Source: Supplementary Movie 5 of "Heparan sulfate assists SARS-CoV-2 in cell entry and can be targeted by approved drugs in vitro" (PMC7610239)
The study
The authors study how SARS coronaviruses enter human cells, screen approved drugs for effects on uptake from the cell surface, and ask how some of these drugs act, including whether they affect the actin cytoskeleton.

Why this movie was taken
It is the before-drug recording of a cell that was filmed again in the next movie after 5 min in 10 µM BNTX, an opioid receptor antagonist. The cell is a live human U2OS cell stably expressing Tractin-EGFP, a label for actin filaments, shown in greyscale (brighter means more label). The line was also made to express clathrin light chain-mCherry, which is not shown as a separate colour here. One confocal panel; part of the cell runs out of the top of the field. The printed clock runs from 0 to 290 s, 30 frames, about 10 s apart. Scale bar 5 µm.

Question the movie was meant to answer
How do the actin filaments and the edge of the cell behave over about 5 min without drug?

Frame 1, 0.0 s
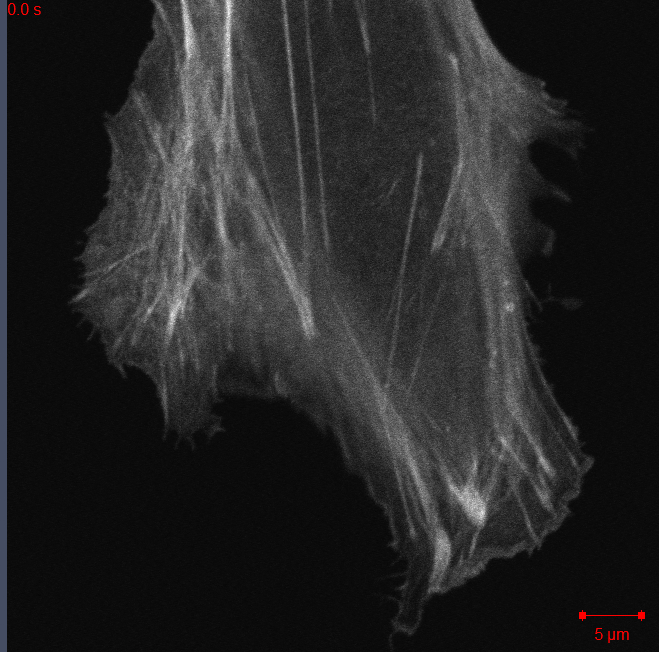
This U2OS cell holds its shape by balancing actin polymerisation against contraction, and Tractin-EGFP, which binds actin filaments, reports where they are concentrated. In cells like this, Arp2/3-nucleated branched networks push the membrane out as lamellipodia, while myosin II pulls on bundled filaments, the stress fibres, anchored to the substrate at focal adhesions. Neither myosin nor adhesions are labelled here. Because endocytic uptake also draws on cortical actin, a drug that alters entry might act through this network; this recording supplies the untreated baseline for the same cell before BNTX.

At the start the cell is well spread and polarised into two lobes. Long, straight stress fibres run along its axis, and dense bundles flank a central region with only sparse fibres. The smooth, concave margin between the lobes suggests an edge under tension between adhesions. In the lower lobe, bundles end in thick, filament-rich wedges, probably where they converge on adhesions, and beyond them a thin actin-rich rim, under about 1 µm wide, looks like a narrow lamellipodium or ruffle. The other lobe carries short spikes, and the opposite flank has ragged, tapering projections, which could be retraction fibres or small protrusions. One frame cannot show which edges are advancing or withdrawing.

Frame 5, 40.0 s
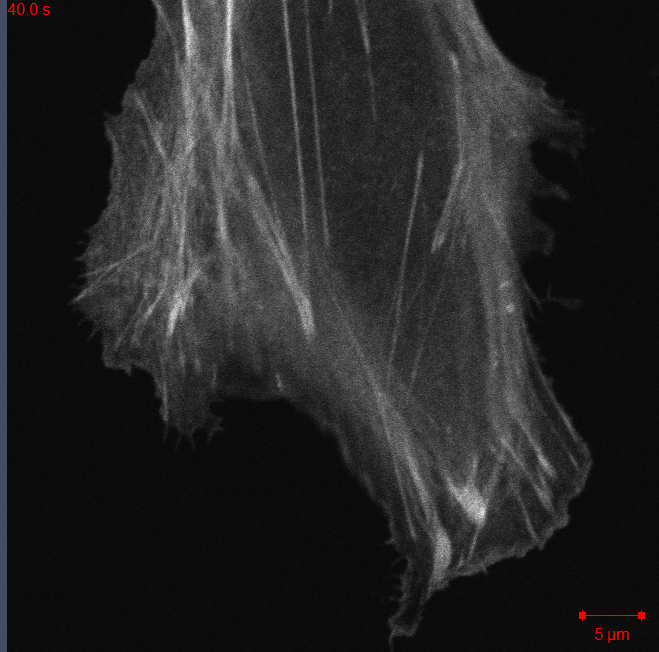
Over these 40 s the cell keeps its load-bearing actin in place and remodels mainly at its margin. The long stress fibres and their thick ends in both lobes hold position, as expected if myosin tension is balanced by firm adhesions; filament subunits could still be exchanging inside the bundles, which this label would not reveal.

At the tip of the lower lobe, the folded, actin-rich rim becomes thinner and smoother, and the angular corner beside it rounds off, with parts of the edge shifting outward by no more than about 1 µm. This fits a ruffle flattening as its branched actin turns over, with slight protrusion, rather than sustained advance. The other lobe also reshapes a small stretch of edge, where a spike gives way to a blunter margin. The tapering projections on the opposite flank barely change, so they are neither growing nor retracting quickly.

Near that flank, a small spot becomes a clearer arc beside a persistent one, possibly actin around a vesicle, though its identity is unknown.

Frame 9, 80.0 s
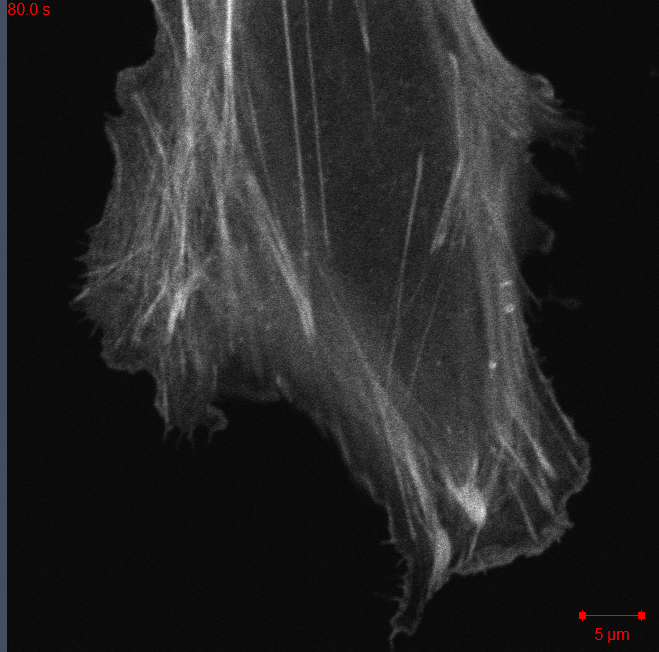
The cell is now protruding in several small patches while its contractile scaffold stays in place, so assembly at the edge is local and not a shift of the whole cell. On the outer flank, on the two-spiked lobe's side, a blunt bulge grows by roughly 1.3 µm from 40 to 80 s and fills with Tractin-EGFP as it does so. That suggests a small Arp2/3-driven lamellipodium; a bleb usually expands within seconds and starts actin-poor, so it is less likely. At this lobe's tip, spikes partly merge into a rounded flap, and a smaller knob forms on the opposite flank.

The rim of the lower lobe becomes notched and thickens again, so its earlier smoothing was one phase of ruffling. Stress fibres and their thick ends barely move.

Among the flank bundles, a faint actin spot that has been there since the start brightens from about 50 s, to nearly twice its earlier contrast, while the earlier arc fades and returns. Actin is probably accumulating at an existing structure, perhaps a vesicle, or that structure is coming into focus; without the clathrin signal, uptake cannot be inferred.

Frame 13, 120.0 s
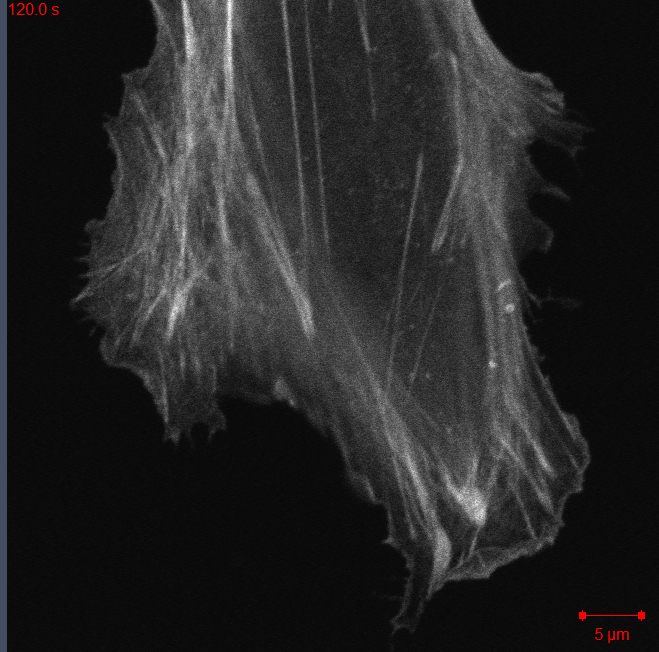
The cell is trading one set of short-lived protrusions for another, so actin assembly and withdrawal roughly balance around its margin. The flank bulge that had been growing draws back by about 0.7 µm and leaves a pointed corner, and the rounded flap at the two-spiked lobe's tip shrinks. In its place, an actin-rich flap forms on the neighbouring spike, and a thin sheet fills the notch beside the tip, each by about 1 µm. The knob on the opposite flank widens into a ruffled flap about 0.5 µm farther out. Small actin-rich patches also form along the concave margin between the lobes, so that edge can still nucleate filaments despite its presumed tension.

The lower lobe divides the same way: part of its front edge advances by about 0.5 µm, with fine folds inside it, while the neighbouring corner draws in by a similar amount. Arp2/3 activity is probably switching on and off locally, with poorly anchored protrusions collapsing.

Stress fibres and their thick ends hold position. The two flank spots persist beside the changing arc throughout these 40 s, longer than a brief endocytic actin burst would be expected to last.

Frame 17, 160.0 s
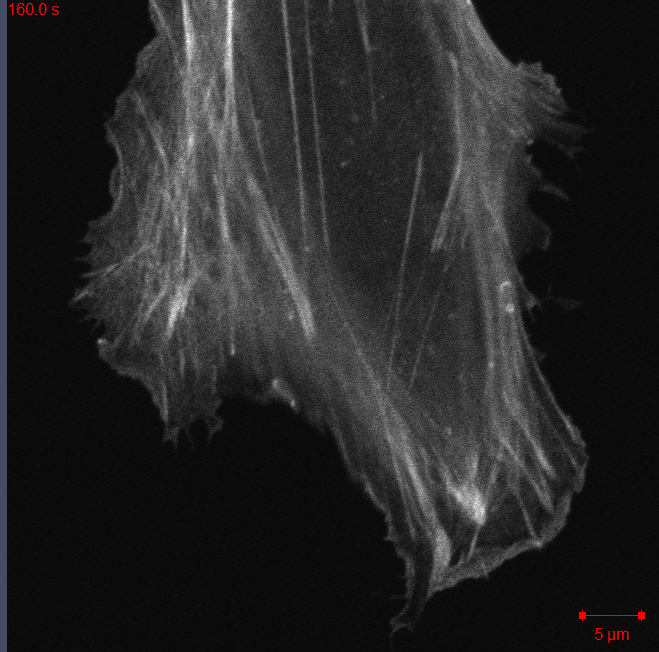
The cell consolidates its leading rim while it keeps exchanging protrusions elsewhere, so local turnover continues without net migration. At the lower lobe's front, the fine folds merge over the whole interval into a more even, actin-rich band; the notched corner beside it fills in by roughly 0.5 µm while the front itself slips back slightly. This probably reflects a ruffle settling back into a continuous branched network, its assembly offset by retrograde flow or disassembly.

Along the concave margin, one small protrusion collapses into a smooth edge while an actin patch sharpens, so neighbouring stretches are regulated independently. The two-spiked lobe's flank loses its pointed corner while a sheet next to it pushes out by about 1 µm, and the ruffled flap opposite broadens. At this lobe's outer corner, actin condenses into a small, dense spot by 160 s. Stress fibres and their anchored ends still hold position.

The arc curls into a hook beside its persistent spot, which shows a hollow centre at 140–160 s, as actin around a vesicle might, though the cargo is unknown. The lower flank spot dims by about a third from 140 s but remains detectable, so its actin has thinned or it has shifted in focus.

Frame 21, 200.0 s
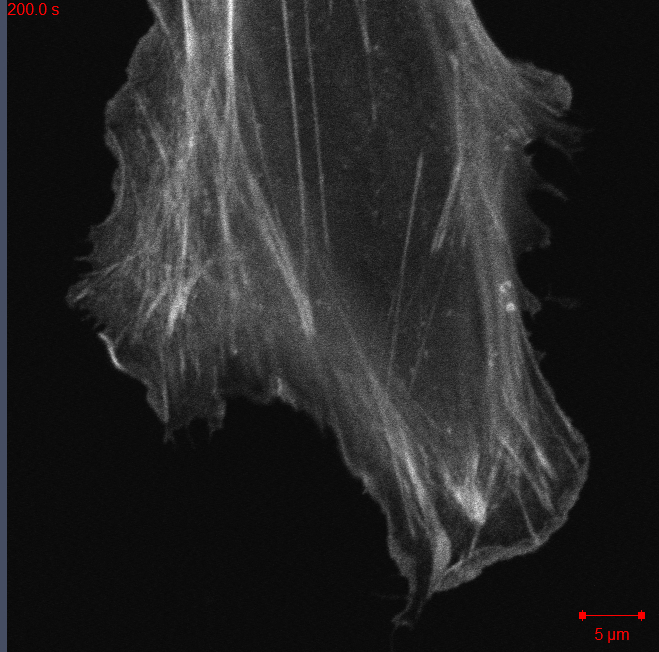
The cell again swaps one set of protrusions for another, with its contractile scaffold unmoved. On the flank opposite the two-spiked lobe, the ruffled flap loses its ragged outline and swells into a smooth, rounded lobe nearly 1 µm farther out. It keeps filamentous actin throughout and grows over tens of seconds, favouring a branched-actin protrusion over a bleb. The other lobe's upper flank also rounds outward by about 0.8 µm.

At that lobe's outer corner, the dense actin spot holds until 180 s and is then joined, by 190 s, by a narrow, dense line running along the whole corner edge, which has drawn inward by about 0.7 µm. The margin is probably folding up or compacting as it withdraws, though new assembly could look the same. The lower lobe's rim becomes smoother as its front draws back by about 0.5 µm, while small spikes along its inner side give way to a sheet that advances by about 0.7 µm.

The spot in the lower flank bundles brightens again around 180–190 s at the same place and then dims, so it had not been dismantled for good. The persistent spot and the arc also remain.

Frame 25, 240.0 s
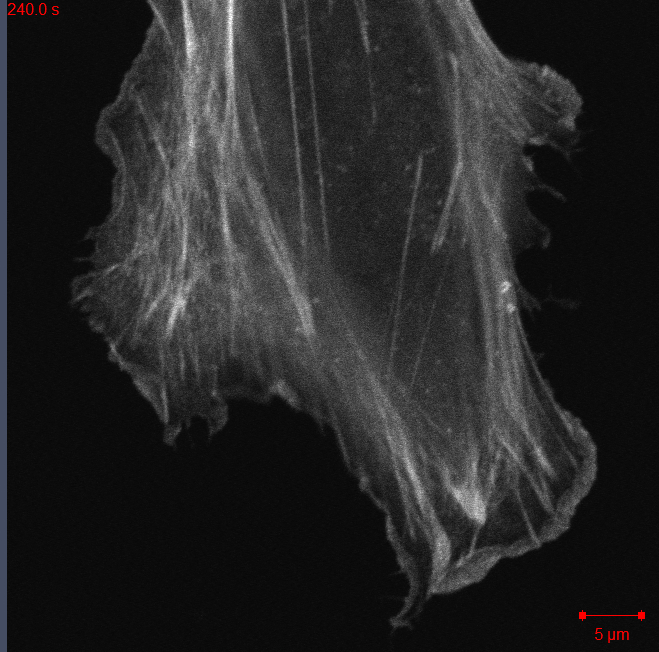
The cell now builds a wider lamellipodium on the lower lobe while its stress fibres stay put. At the lobe's outer corner, the actin-rich rim widens from about 0.8 to 1.4 µm, with the upper shoulder starting to move out by about 220 s, and the edge advances by about 0.7 µm. The band's inner border and the fibre ends behind it barely move, so the network has widened mainly by adding filaments at the membrane, probably through Arp2/3, faster than older filaments are removed from its rear. This is a clearer net gain than the earlier ruffling.

The dense line at the two-spiked lobe's outer corner is brightest around 210–220 s, then fades. From 220 s a small, fainter sheet pushes out in front of it, and thin sheets start to fill the notch on one side and the spiked edge on the other. A fold or compacted network is probably being dismantled as fresh protrusion replaces it. That lobe's upper flank bulges about 0.8 µm farther, and the opposite flap also extends by nearly 1 µm but becomes ragged again.

The flank arc closes into a ring around 220 s, then opens into a hook as its neighbouring spot dims; vesicle-associated actin remains possible but unproven.

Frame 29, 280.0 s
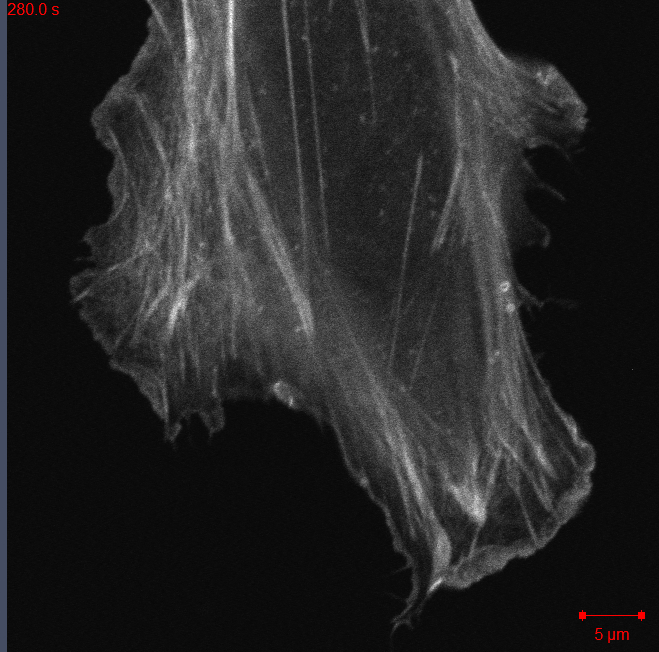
The cell's newly widened lamellipodium stops advancing and begins to ruffle, so the gain was another temporary phase. At the lower lobe's upper shoulder, an actin-dense line appears by 260 s and brightens as the smooth rim becomes notched and draws in by roughly 0.5 µm; a fainter dense band forms within the rim around the corner by 270 s. Branched actin there is probably folding or compacting where adhesion is weak. Where the front rim meets the trailing point, a sharp, dense streak strengthens by 270 s as the rim's end pulls back, perhaps a fold under tension. Along the lobe's inner side, the earlier sheet also withdraws by about 0.7 µm.

Other margins still protrude. The two-spiked lobe's upper flank and the opposite flap each gain up to about 0.9 µm, and sheets join the spikes at that lobe's outer edge into a continuous border. The stress fibres stay anchored.

The flank arc repeatedly looks like a small closed ring from 250 s, about 0.7 µm across, beside a spot that has looked hollow on and off. This strengthens the case for actin around vesicles larger than typical clathrin-coated pits, but shows neither cargo nor internalisation. The patch on the concave margin opens into a loop, probably a curled ruffle.

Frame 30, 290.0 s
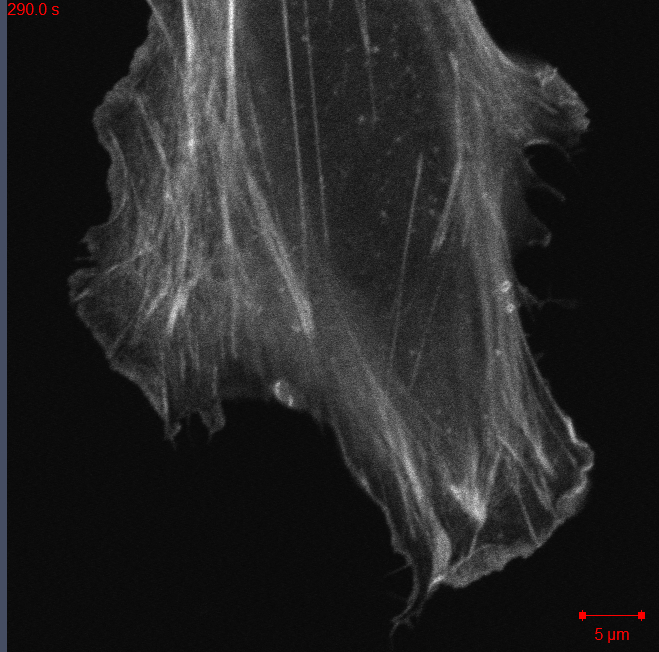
The cell ends the recording still folding back part of its newest lamellipodium, while its stress fibres and their anchored ends hold. At the lower lobe's upper shoulder, the actin-dense line sharpens and brightens and the notch beside it deepens. The dense band in the rim around the corner also sharpens into a line, with a hazy border outside it, so the ruffle is spreading, probably as poorly attached branched network lifts or compacts. The front rim farther along keeps its width, so withdrawal remains local.

The loop on the concave margin stays open, about 1.5 µm across, with denser walls, consistent with a curled ruffle. Beneath the opposite flap, a thin actin-rich line now sharply outlines the concave edge, perhaps a fold or edge bundle. The small flank ring looks less cleanly closed, so its vesicle identity remains tentative.

Over 290 s without drug, this cell therefore combines a stable contractile scaffold with local edge excursions of roughly 1–2 µm, and its area within the field grows by only about 2%. Ruffling or withdrawal alone after BNTX would not demonstrate a drug effect.

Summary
This U2OS cell keeps a stable contractile scaffold while repeatedly building and dismantling actin at its margin. From 0 to 290 s, the long stress fibres and their thick ends, probably at focal adhesions, stay almost in place, mostly within about 0.2 µm. Myosin pulling against firm adhesions would explain this, although neither is labelled.

Around the edge, protrusions last tens of seconds to a few minutes. A flank bulge grows by 80 s and shrinks by 120 s. The opposite flap widens from about 120 s and remains extended at the end, while another part of the first flank bulges by 240 s. At the two-spiked lobe's outer corner, a dense actin line is brightest around 210 s as the edge withdraws, then gives way to new thin sheets. The lower lobe's rim ruffles, evens out by 160 s and widens by 240 s. From 260 s its upper shoulder folds back, with dense actin lines by 290 s. Local Arp2/3-driven assembly, opposed by retrograde flow and disassembly, probably drives these cycles. A small flank arc first closes into a ring near 220 s and does so repeatedly from 250 to 280 s. The cell does not migrate appreciably.

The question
The movie clearly answers how this cell's visible actin architecture and edge behave without drug. Comparing 0, 80, 160, 240 and 290 s shows that the major stress fibres persist, while the edge moves locally by about 1–2 µm through protrusion, ruffling and withdrawal, and the area in view grows by only about 2%. The 240 and 290 s frames show the clearest switch, from a wide, smooth lamellipodium to a folded one.

It answers the molecular side only partly. Tractin-EGFP shows where filaments are, not how fast subunits exchange, and frames 10 s apart miss faster events. One cell, partly outside the field, cannot define the normal range. Nothing here shows what BNTX does, or whether uptake occurs.

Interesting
Small actin puncta become more numerous in the fibre-poor centre, from about two or three clear ones early on to roughly ten in the last minute. They could be endocytic or vesicle-associated actin, or cortex entering focus; some fibres dim by about 10% while others brighten slightly, so a small focal drift is possible. I am confident of the increase but unsure of its cause. Z-stacks with the clathrin channel would test this.

Of the paired flank structures, the persistent spot looks hollow on and off from the first minutes, while its partner changes from arc to hook to ring and then to a less closed shape. They might be actin-coated macropinosomes or other vesicles; confidence is low to moderate. Fluid-phase dextran and a membrane dye, imaged every 1–2 s, would distinguish these from surface folds.

Along the two-spiked lobe's outer edge, the border changes from a projecting corner, a notch and separate spikes into a nearly straight line by 240–290 s. It does so from both sides: the corner withdraws by about 1 µm by 240 s, while the notch fills by about 1.5 µm in two steps and sheets join the spikes. Tension between adhesions may pull the corner back, but protrusion does much of the straightening. I am confident of the shape change, less of the mechanism. Paxillin imaging, traction microscopy and local inhibition of myosin or of Arp2/3 would test it.

